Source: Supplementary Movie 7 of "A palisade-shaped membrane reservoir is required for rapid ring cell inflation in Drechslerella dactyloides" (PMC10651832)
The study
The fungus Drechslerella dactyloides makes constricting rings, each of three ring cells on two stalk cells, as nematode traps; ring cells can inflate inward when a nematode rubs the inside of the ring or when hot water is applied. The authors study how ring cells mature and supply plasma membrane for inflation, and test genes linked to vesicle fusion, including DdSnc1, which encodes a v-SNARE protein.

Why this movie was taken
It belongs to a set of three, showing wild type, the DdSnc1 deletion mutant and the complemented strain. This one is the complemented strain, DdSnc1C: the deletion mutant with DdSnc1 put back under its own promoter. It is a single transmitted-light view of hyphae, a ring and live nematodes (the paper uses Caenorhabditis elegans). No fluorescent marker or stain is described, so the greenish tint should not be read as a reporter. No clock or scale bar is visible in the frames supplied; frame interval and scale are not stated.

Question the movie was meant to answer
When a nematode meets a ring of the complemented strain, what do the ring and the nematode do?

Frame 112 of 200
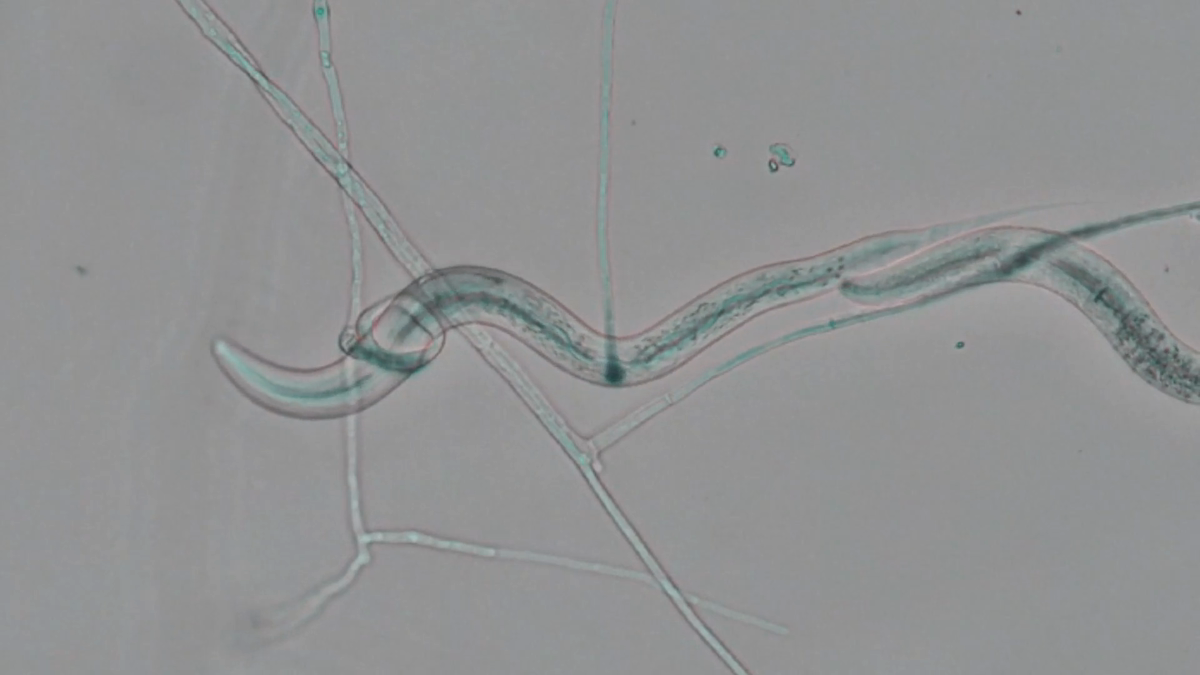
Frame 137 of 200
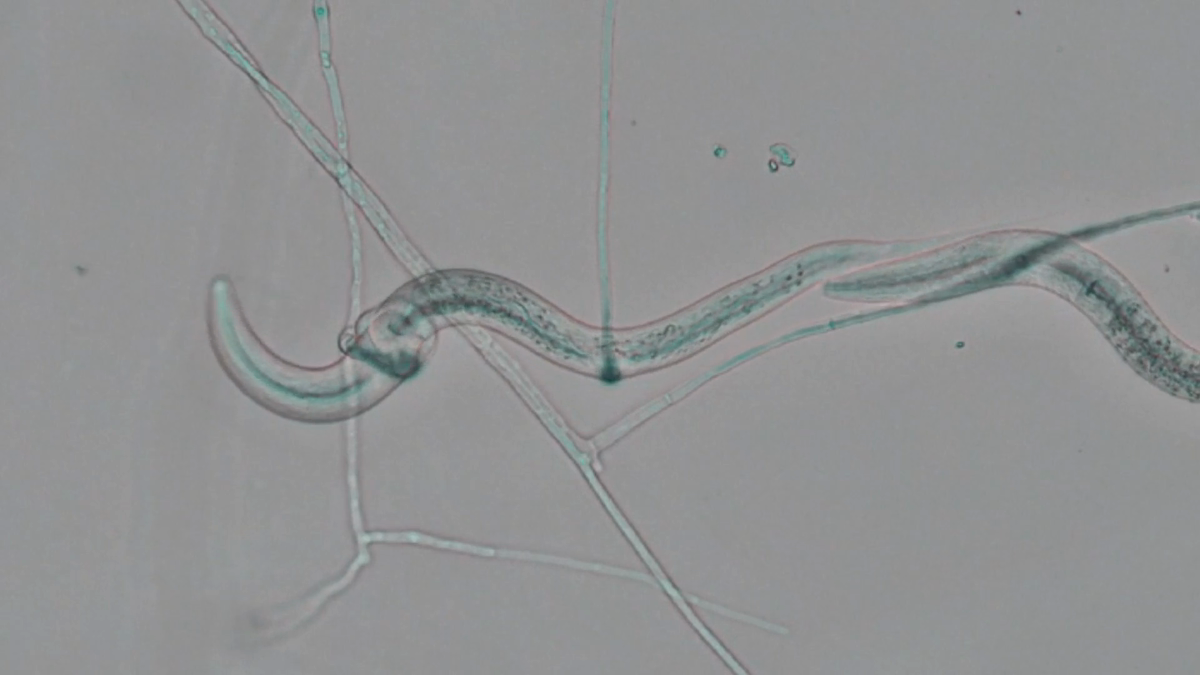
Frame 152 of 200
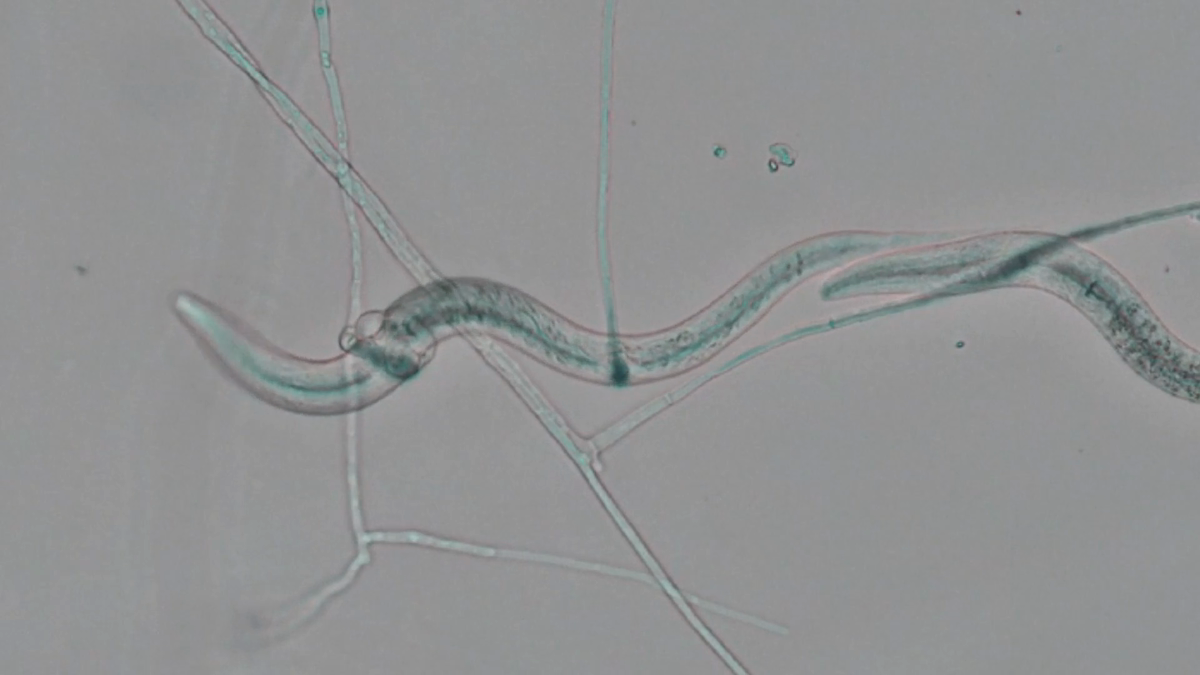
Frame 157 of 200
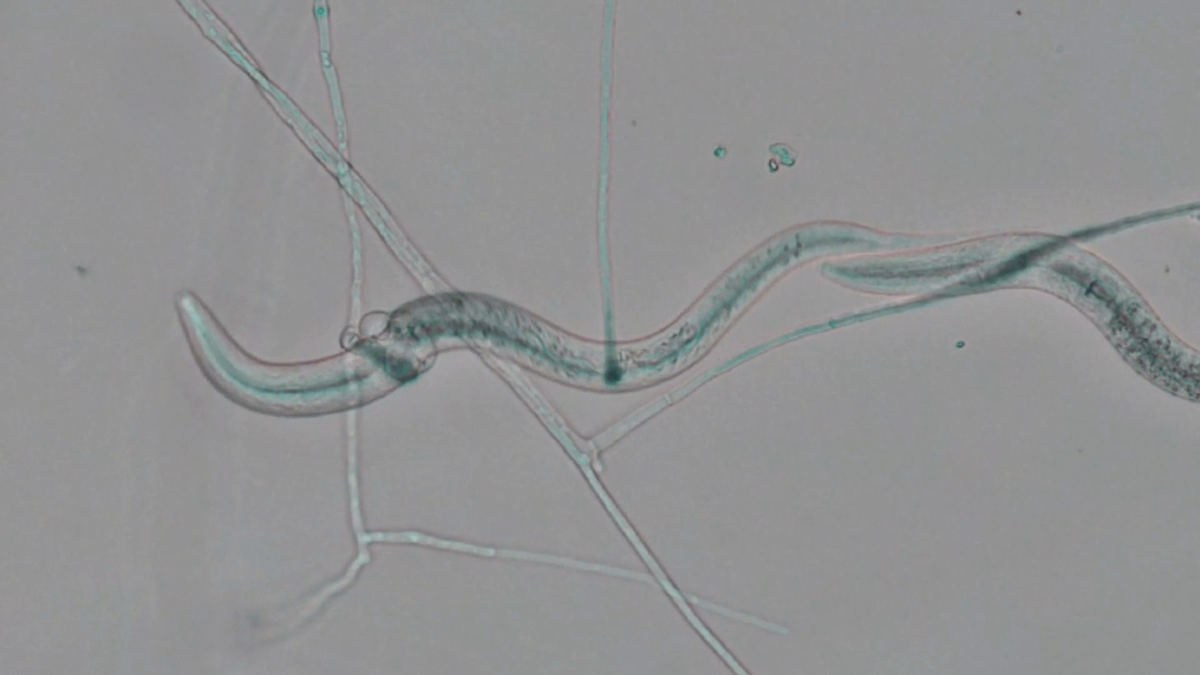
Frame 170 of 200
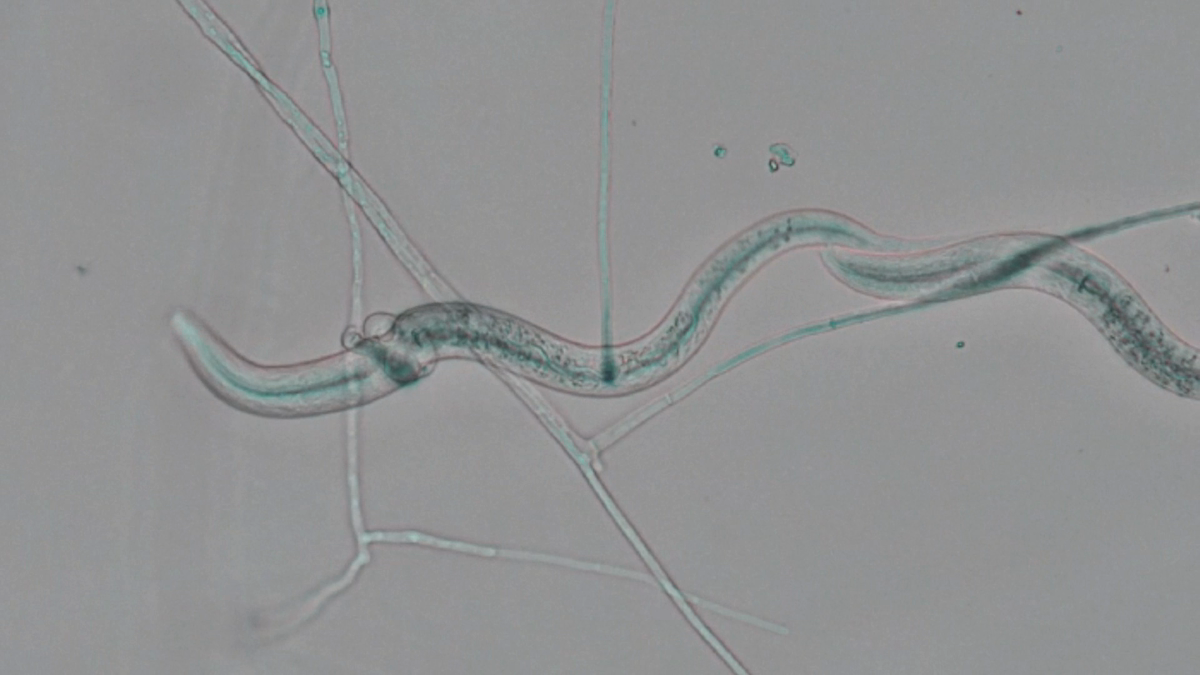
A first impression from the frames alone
Ring cells inflate one after another, leaving the ring partly closed in between. At 137 the cells away from the stalk's inner limb are thick and bulge inward while the cell curving back from the stalk is still slender. That last cell is a rounded clear bulb by 143 and is slightly larger by 152. The ring therefore passes through a partly inflated state, and each cell commits separately. By inference, each cell may sense contact locally, or a signal may pass between cells through septal pores. If signalling is local, a worm might fire one cell and leave the others armed.

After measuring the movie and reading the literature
One trap cell swells a moment late
In the one worm-triggered snare seen clearly, part of the ring is already swollen while the cell beside the stalk is still slender, but the gap is a single recorded image and does not show how the cells are triggered.

The tests that would decide the mechanism could not be run: fast face-on imaging, touch at one point, and a block or calcium signal between cells. What follows concerns one ring and one distinct image.

The constricting ring has three cells that balloon inward to grip a worm. The first reader noted that in the complemented strain they do not balloon together. In 1 of 1 ring this is seen. At frame 136 the ring is open. At 137 the bottom is rounded and the right side has collapsed inward, while the cell curving back beside the stalk keeps its slender outer outline. At 142 that cell is a clear bulb. A match that tolerates small shifts gives the largest change at 137 for the bottom and right regions (0.084, 0.213) and at 142 for the left (0.292), while a stalk control stays still.

Several results count against a clean sequence. Frames 137-141 are one repeated picture, so the delay is one image of unknown duration. The left region already changed at 137 (0.177) and its inner wall faded then. The right side changed in both steps (0.175 in the second), and is blurred in the middle image, so the exposure may straddle the event. Septa were not traced, so two steps are shown, not three cells in turn.

None of 3 other inflation movies repeats it clearly. In Movie 1 one ring changes in both halves at about the same time, and another hints at a lag. Movie 5 is blurred and hints at the opposite order. Heated Movie 3 has double-outlined frames before all cells are round.

The modest reading is that separate compartments swell with slight scatter in start or speed (inference, about 60%). A shared start with one slow, hindered or poorly seen cell remains open (about 25%). Local touch sensing and relay through pores are untested, and no armed cell left behind was seen.

The source paper already shows rings with some cells round and another slender, after heat and salt, and partly inflated mutant rings. Fig. 4l skips the moment, and the passages read give no order. A related paper, PMC9769606, has wild-type time-lapses of partial inflation; I read passages but did not view those movies, so they may already show it.

Verdict: the half-closed moment is real in this ring, small, and a new case of a known kind; separate firing is not established.

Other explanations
1. Same start, with the left cell slower, hindered by the worm, or masked by tilt and by an exposure that straddles the event: about 25%. For: left inner wall changes at 137, blur on the right, tilted ring. Against: left outer wall does not move until 142, bottom part already looks full at 137.
2. Relay from cell to cell (septal pores or pressure): about 8%. Untested.
3. Contact-local triggering: about 5%. Contact point cannot be seen; the worm filled the ring for about 100 frames first. If the mixed state in heated Movie 3 is real, scatter does not need local touch.
4. Repeated frames making a false order: about 2%. Duplicates stretch the apparent delay, but 137 and 142 are different images.

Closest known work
Nearest: PMC10651832 (source, opened): unequal inflation of cells within a ring is shown in still images after heat and salt or in the mutant; left over is a brief unequal state in a worm-triggered ring.
PMC9769606 (opened, passages only): wild-type time-lapses of a complete and a partial inflation (Fig. 4D,E, Movies S4, S5); the figures and movies were not viewed, so they may already show staggered cells.
PMC10607529 (opened, passages only): fraction of inflated traps after calcium-uptake knockdown; nothing found on order.
PMC3924618, PMC9322116: search openings only, not opened.
Older light-microscope studies of ring closure are a lead from memory, not checked.

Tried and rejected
Reading 137-143 as seven time points: rejected, it is two distinct images. Whole-ring shift as the cause: not enough, given the shift-tolerant match and still stalk. Order from Movie 5: frame 124 is blurred and edge-on; not rankable. Movie 1: upper ring changes in both visible halves at 117-121, which speaks for near-simultaneous swelling; lower ring bulges at 607-611 before the stalk-side part clears at 613-615, only every second frame kept. Movie 3: frames 9-13 have double outlines, from blending or exposure; all cells round at 14.

